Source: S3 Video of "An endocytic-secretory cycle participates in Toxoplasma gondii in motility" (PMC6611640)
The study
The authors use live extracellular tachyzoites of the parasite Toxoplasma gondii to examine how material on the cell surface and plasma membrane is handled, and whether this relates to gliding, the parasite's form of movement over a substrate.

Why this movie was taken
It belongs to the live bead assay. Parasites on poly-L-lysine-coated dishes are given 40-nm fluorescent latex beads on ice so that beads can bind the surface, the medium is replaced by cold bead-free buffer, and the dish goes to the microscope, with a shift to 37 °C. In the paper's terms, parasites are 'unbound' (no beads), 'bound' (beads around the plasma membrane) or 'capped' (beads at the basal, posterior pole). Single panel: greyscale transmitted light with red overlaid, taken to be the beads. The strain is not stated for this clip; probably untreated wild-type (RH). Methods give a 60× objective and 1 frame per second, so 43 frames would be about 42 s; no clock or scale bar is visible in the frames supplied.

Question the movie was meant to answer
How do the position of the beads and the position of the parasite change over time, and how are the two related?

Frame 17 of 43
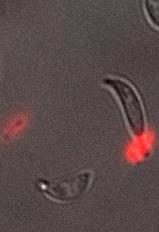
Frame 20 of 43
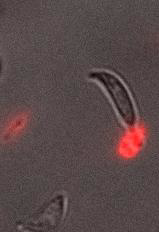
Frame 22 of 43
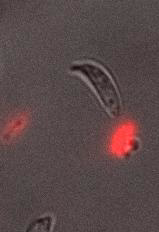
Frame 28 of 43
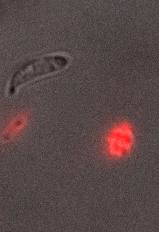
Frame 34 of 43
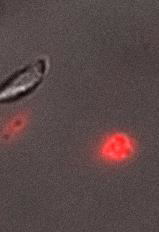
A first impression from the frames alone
The whole posterior cap is lost as one package, turning a 'capped' cell into a bead-free cell that still moves. Seen: the cap hangs behind the tapered rear (frames 17-21). By frame 23 there is a clear gap behind a rounded rear, and the clump then stays on the dish while the cell surges between frames 27 and 28. No bead signal remains on the visible cell and no trail marks its track. Background: the assay scores parasites as unbound, bound or capped. Inference: a cell scored 'unbound' could be one that capped and then shed, so the classes may not be independent histories and capping could be undercounted in motile cells. Bulk loss also raises the question of whether beads cross-link surface membrane into a detachable package, or whether gathered surface is normally discarded this way.

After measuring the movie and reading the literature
Gliding parasite drops its cap of beads
In the one cell filmed, a moving Toxoplasma parasite drags a clump of fluorescent beads at its rear, leaves the clump behind and keeps moving with no beads detected on it, which is what the authors made this movie to show.

One parasite in this movie loses a clump of beads and glides on: 1 of 1. What cannot be tested comes first. The cell is already capped in frame 1, so the movie does not show that this clump was gathered by surface flow. There is no membrane label, no clear cause of release and no rate.

What is seen is firm. The parasite drags a bright clump at its rear, leaves the field at the right edge and comes back with it. Between frames 21 and 23 they part. The gap goes from zero to about 30 pixels, then to 45-81 pixels in frames 28-43, without rejoining. No bead signal is detected on the freed cell. Artificial spots added to its rear show that 20 grey levels would have been seen and 10 would not, so a few remaining beads are possible.

Several measurements limit the claim. Clump brightness does not fall at release, but it varies from 106k to 154k while attached and is saturated, so it cannot prove that the whole cap left. Frames 3 and 8 show gaps that close again, probably because the two colours were taken in turn during fast movement. The final gap lasts 21 frames and is present in transmitted light too. The clump also rounds up and moves about 6 pixels in frames 27-29 before settling, which argues against firm anchoring to the dish.

In three other bead movies, about six capped cells keep their caps, but only one of them glides. It may leave a minor patch behind, or that patch may be a neighbour. These movies show caps forming from surface-bound beads, which makes a translocated cap more likely here than a loose aggregate. They do not show the loss repeating.

The paper reports the finding itself. It titles this clip 'Loss of capped beads in gliding parasites', cites it as an example of beads shed after translocation, and defines unbound cells as those that never interacted or lost their interaction. Its model figure allows membrane to be left behind after translocation. An earlier paper from the group proposed posterior membrane shedding or recycling. The reader's idea that 'unbound' can hide earlier capping is therefore the authors' own; that it distorts the counts is not shown by one cell.

Real, already reported, and of low interest as a discovery. Tracking many cells with a membrane label would answer what remains.

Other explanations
1. Loose bead aggregate carried at the rear rather than a translocated cap: about 15%. For: large clump with granules in transmitted light, loose after release, cap formation not filmed. Against: stays at the rear through many turns; caps of this kind form in S1, S2 and S4.
2. False gap from channel lag: under 2% for frames 23-43, since it lasts 21 frames and the granules are also apart from the cell in transmitted light; likely for frames 3 and 8.
3. Bleaching, defocus or uptake of beads: under 3%; the clump stays bright and apart.
4. A different bead-free cell replaces the capped one: under 3% for frames 16-31, where the cell stays in view.
5. Partial rather than complete loss: about 10%, below the detection limit of a check.
6. Membrane or secreted material leaving with the beads: compatible with 1 or with the best explanation; untested.

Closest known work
PMC6611640 (passages opened): same movie, same event, same caveat on the unbound class. Left over: only the pixel timing, the rounding of the clump after release and the detection limit; no new biology.
PMC5242020 (passages opened): same bead assay and classes; defines unbound as no interaction and proposes membrane shedding at the posterior end or endocytic recycling. Loss of a whole cap not found in the passages read.
PMC3406075 (passages opened): shedding of the adhesin TRAP needed for robust sporozoite gliding; molecular cleavage, not a bead clump.
PMC2858701 (abstract only): ROM4 and adhesin shedding in Toxoplasma.

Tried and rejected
Residual beads on the freed cell: none detected; spike-in test sets the limit at about 10-20 grey levels. Clump signal before and after as proof of complete loss: inconclusive, because it varies widely while attached and is saturated. Channel lag for the lasting gap: rejected. Rejoining: none by frame 43. Same event in S1, S2 and S4: no clear case. Membrane content, rate and cause: not testable here.

